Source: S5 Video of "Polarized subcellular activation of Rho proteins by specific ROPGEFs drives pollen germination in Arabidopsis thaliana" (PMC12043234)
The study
ROPGEFs (GEFs) switch on ROP proteins, small GTPases involved in polar cell growth. The authors film fluorescently tagged GEFs in pollen grains germinating in vitro, and use mutants, to ask what individual GEFs do when a grain starts to form a pollen tube.

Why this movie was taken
It is one of a set of movies comparing five pollen GEFs. It shows GEF13 fused at its N-terminus to the yellow fluorescent protein mCitrine and expressed from a GEF12 promoter fragment (label Gef12p::mCit-GEF13). Yellow shows where the tagged protein is; there is no second marker. The plant background is not stated for this line. Grains lie on solid pollen germination medium with 24-epibrassinolide at 22 °C. Single-panel confocal view, one image every 30 s; the printed clock runs from -15.0 to 5.0 min, with 0 defined as the first frame with a visibly emerged pollen tube. Scale bar 10 µm.

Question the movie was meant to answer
Where in the pollen grain is mCit-GEF13, and does its distribution change over time before and during germination?

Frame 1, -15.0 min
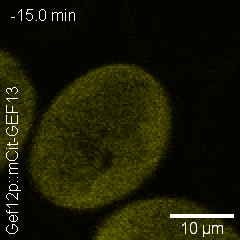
An Arabidopsis pollen grain is a large vegetative cell carrying two sperm cells, and on germination it must choose one patch of its surface and push a tube out there. In pollen and other plant cells, ROP GTPases at the plasma membrane organise this polarity: GEFs load them with GTP, and active ROP directs actin and secretory vesicles to the growth site. Where a GEF gathers can therefore mark, or help set, that site. Here mCitrine reports the location of GEF13 protein only, not ROP activity, and the GEF12 promoter sets its expression.

Fifteen minutes before emergence, the central grain is plump and oval, as expected of a hydrated grain, and has no bulge. GEF13 is spread through the cytoplasm, somewhat richer in a broad peripheral zone and weaker in the interior, where organelles, vacuoles or the vegetative nucleus and sperm cells probably exclude it; without a second marker I cannot say which. The close-up of one end shows no sharp membrane line or cap, and the slightly stronger areas along the flank and opposite end are broad and cytoplasmic. GEF13 thus shows no evident polarity yet. The question is whether a membrane domain forms before the tube emerges, only with it, or not at all.

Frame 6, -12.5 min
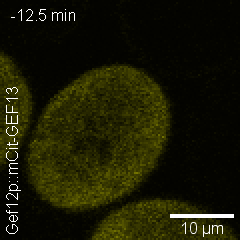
The grain's interior is being slowly rearranged, but GEF13 has still not polarised. The small GEF13-poor pocket inside the grain moves 2-3 µm toward the centre over 2.5 min and loses its sharp edge as it joins a wider weak area. The excluding body is therefore probably mobile, such as a vacuole, a nucleus or a group of organelles carried by cytoplasmic movement, although a small change in focal plane could look similar.

GEF13 around it stays diffuse and richest in the broad outer cytoplasm, which holds well over half as much again as the centre. Single bright specks come and go and are noise, but a mild surplus of about a tenth at the lower end lasts through the whole interval. It is several micrometres deep, so it marks where cytoplasm lies thick rather than a growing membrane patch. The grain keeps its oval outline with no bulge. If a germination site has already been chosen, GEF13 does not yet reveal it in this plane.

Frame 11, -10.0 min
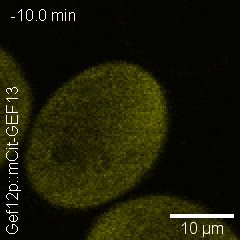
The grain's cytoplasm is becoming lopsided, and GEF13 with it. From about -11.5 min GEF13 grows richer along the flank facing away from both neighbouring grains, and by -10 min this forms a zone several micrometres deep, while the lower end loses its earlier slight enrichment. Meanwhile the weak interior spreads toward the opposite flank: the pocket followed earlier fades as a second one, nearer that flank, becomes the clearer of the two.

The paired shifts suggest that organelles or vacuoles are moving to one side and GEF13-containing cytoplasm is filling the other, probably by actin-driven movement, though slight tilt or focus drift could contribute. The enriched zone fades gradually inward without a sharp rim, so this is not yet recruitment to a membrane domain. Unlike the earlier flickering patches, it persists over several frames, making it the first candidate for polarity. Whether it marks the germination site is still unknown, as the outline has no bulge.

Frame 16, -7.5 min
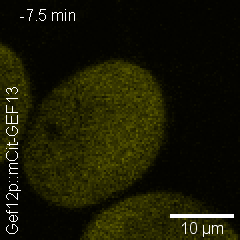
GEF13-rich cytoplasm is now travelling inside the grain, along the rim and into the interior, rather than being held at one surface. The enriched zone, centred on the outer flank at -10 min, shifts about 20° around the rim toward the free upper end by -7.5 min, roughly 1.5 µm per minute, while the oval outline hardly turns. Over the same time it broadens inward until the formerly weak centre is as rich as the average of the outer cytoplasm. A protein anchored in a membrane domain would not be expected to slide and spread like this, so the zone looks like a mass of moving cytoplasm.

In other work on Arabidopsis pollen, actin filaments rotate along the grain's edge before germination and the cytoplasm circulates with them (PMC11211427); the same motion is a likely cause here, though actin is unlabelled. The visible section also narrows by about half a micrometre around -8.5 to -8 min, so a shift in focal plane probably adds to the filling of the centre.

The GEF13-poor region is now confined to the opposite side, where a pocket about 2 µm wide stays nearly in place from -8.5 min and becomes clearer, probably a vacuole or other excluding body. The grain shows no bulge or GEF13 cap.

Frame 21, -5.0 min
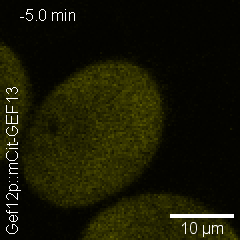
The grain's cytoplasm keeps its lopsided arrangement but slowly turns and evens out, and GEF13 still marks no membrane site five minutes before emergence. GEF13 stays about a third richer in the half facing away from the neighbouring grains, down from over 40% at -7.5 min. Its richest part keeps drifting along the rim toward the free upper end, whose signal now also exceeds that of the far end by about a third. The gradient falls off smoothly over micrometres with no bright rim or cap, which supports circulating cytoplasm rather than protein held at the membrane.

On the other side, the small excluding pocket keeps nearly the same position, sharpest around -7 to -6 min and then softer by -5 min, as a vacuole or other body shifting slightly through the focal plane might. It does not travel with the GEF13-rich zone, so some contents are held in place while the cytoplasm around them moves.

GEF13 signal dims slightly in the neighbours as well, which points to bleaching or focus rather than protein loss. The outline has no bulge.

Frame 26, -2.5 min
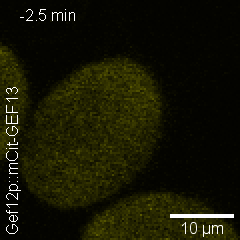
The grain now holds its GEF13-rich cytoplasm at one end: the outer flank loses its surplus while the free upper end keeps it. The flank's advantage over the neighbour-facing side falls from about 30% to 10% between -5 and -4.5 min and is almost gone by -2.5 min. The upper end stays about a quarter richer than the middle and the far end, which are now alike. The richest zone, which had been moving around the rim, thus comes to rest at this end by about -4.5 min. Probably the circulating cytoplasm is being reorganised along the grain's long axis, though the cytoskeleton is unlabelled.

The excluding pocket near the neighbour-facing flank blurs by -4.5 min and is no longer distinct by -4 min. The section narrows by about half a micrometre in the same frame, so the pocket may simply have left the plane, and part of the flank's sudden loss may have the same cause.

The upper end's edge advances by no more than about half a micrometre, too little to call a bulge. Its enrichment is several micrometres deep with no membrane line or cap, so any early polarity shown here is that of the cytoplasm, not of a GEF13 membrane domain.

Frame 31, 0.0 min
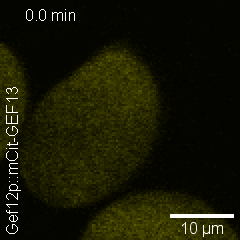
The grain breaks symmetry and starts to push out a tube at its upper end, the end where GEF13-rich cytoplasm was already resting. Outgrowth accelerates rather than starting at once: the edge creeps forward about half a micrometre between -2.5 and -1 min, gains about as much again by -0.5 min, then advances about 1 µm in the last 30 s as the adjoining flank turns slightly concave. Probably the wall yields locally to turgor as vesicles deliver membrane and wall material, though neither process is labelled.

GEF13's bias toward this end strengthens as it begins to move, from about a quarter to about half more than the far end. Most of the change is relative: the rest of the grain weakens while the emerging end holds or slightly gains. The surplus spreads over several micrometres and fades softly at the bulge's edge, where the outermost micrometre is weaker than the cytoplasm behind it, unlike a membrane-held domain. GEF13-containing cytoplasm is therefore concentrated at the emerging end, perhaps through streaming or because organelles occupy the rest of the grain. Visible membrane recruitment of GEF13 did not precede emergence in this plane, although a weak membrane pool could be hidden by the cytoplasmic signal.

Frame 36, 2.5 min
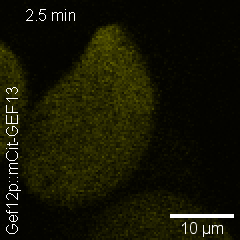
The grain turns its bulge into a young tube, and GEF13 becomes richer throughout the cytoplasm of the new tip rather than forming a line at its membrane. The apex advances about 3 µm in 2.5 min and narrows from a broad shoulder to a blunt cone. Growth is uneven: about 1 µm by 0.5 min, continuing the pace of emergence, almost none from 1 to 1.5 min, then about 1 µm more by 2 min.

The lower neighbour meanwhile probably ruptures or discharges. Between 0 and 0.5 min it loses nearly half of its GEF13 signal, and a faint haze appears outside the grains on both sides of it, while the other neighbour and the germinating grain keep their brightness. Its signal falls further over the next 2 min as the haze slowly thins. A shift of focus would hardly put signal into the gap between grains, but the breach itself is not in this plane.

From about 1 min GEF13 is strongest 1-4 µm behind the apex, with a richer strip along the outer flank around 1.5 to 2.5 min. The broad bias toward this end preceded emergence; only the tight focus in the tip comes with outgrowth. GEF13-rich cytoplasm is therefore probably streaming into the tip while larger bodies stay behind; weak binding to tip vesicles is possible but unresolved here.

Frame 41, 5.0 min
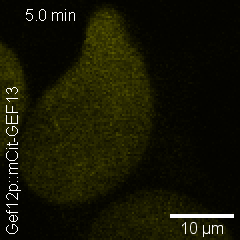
The grain turns its blunt cone into a short tube, and GEF13 fills it as a cytoplasmic protein without settling at its membrane. The apex advances slowly until 3.5 min, then faster, gaining almost 3 µm in all. The neighbour-facing flank bends into a clear neck, leaving a rounded tip about 6 µm wide that still merges smoothly with the outer shoulder. Expansion is therefore concentrated at the apex, probably because soft new wall is added there while the flanks stiffen; ROP and actin presumably guide this but are unlabelled.

GEF13 is richest in the outermost few micrometres at 3 to 3.5 min, then spreads through the tube and adjoining shoulder as growth speeds up. The tube end stays nearly half again as rich as the far end of the grain, while the grain's centre no longer stands out as a GEF13-poor zone. This fits cytoplasm moving toward the tube, with no excluding body distinct enough to follow. In other work, Arabidopsis GEF8 and GEF9 localise to the apical membrane of pollen tubes whereas GEF12 is mainly cytosolic (reviewed in PMC7057574); GEF13 here resembles the second pattern, though a faint membrane pool could be hidden by the cytoplasmic signal.

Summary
A pollen grain germinates by confining wall expansion to one patch, a polarity that other work links to GEF-activated ROP at the plasma membrane. Here mCitrine reports where GEF13 is, not ROP activity. At -15 min the oval grain held GEF13 throughout its cytoplasm, with less in the interior. From about -11.5 min GEF13-containing cytoplasm became lopsided, richer along the flank facing away from the neighbours. This zone then moved about 60° around the rim, at 1.5-2 µm per minute, while the weak centre filled. By about -4.5 min it rested at the free upper end, which kept its surplus as the flank lost its own. That end crept forward from about -2.5 min, became more pointed by -1 min and visibly bulged at 0 min. The tip then advanced roughly 6 µm in 5 min, with a pause at 1 to 1.5 min, forming a short tube about 6 µm wide with a neck on one side. GEF13 filled the tube, richest just behind the apex from 1 to 3.5 min, probably because cytoplasm moved in.

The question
MCit-GEF13 is cytoplasmic throughout. Its distribution changes, but only in broad gradients: toward the outer flank at -10 min, at the future tube end from about -4.5 min, more strongly there at 0 min, and through the tube at 5 min. No membrane line or cap appears before or during emergence. In the companion movies, mCit-GEF8 and mCit-GEF11 each show a bright patch at the grain's edge before emergence, so such patches can be seen with this kind of imaging; GEF8 then also brightens far more in the young tip. The movie therefore answers clearly for strong membrane recruitment, which is absent in this plane, but only partly for weak recruitment. Dim signal, focal-plane shifts near -8.5 and -4.5 min, the lack of a membrane or volume marker and the single grain followed could hide a faint or out-of-plane pool. The tag could also affect targeting.

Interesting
1. GEF13-rich cytoplasm travels around the rim and comes to rest at the future tube end more than four minutes before emergence. In other work, actin rotates along the grain's edge before germination, and a collar-like actin structure then forms at the germination site (PMC11211427), so the halt might mark that switch. Confidence is moderate for the movement, low for the cause, since focus also shifted. Free fluorescent protein with an actin marker in many grains, with and without latrunculin, would test this.

2. A small GEF13-excluding pocket stays in place from -8.5 to -5 min while the surrounding cytoplasm moves, then vanishes by -4 min. It could be a vacuole or part of the nuclear region held against the flow. Confidence is moderate that something excludes GEF13, low on its identity. Tonoplast and nuclear markers in z-stacks would identify it.

3. The lower neighbour loses nearly half its signal within 30 s just after the main grain germinates, as a haze appears outside it. Its signal had risen by about 40% from -2.5 to -0.5 min. It probably burst, perhaps because turgor outran its wall. Confidence is moderate, because the breach is out of plane. A membrane-impermeant dye and z-stacks under different osmotic conditions would test it.

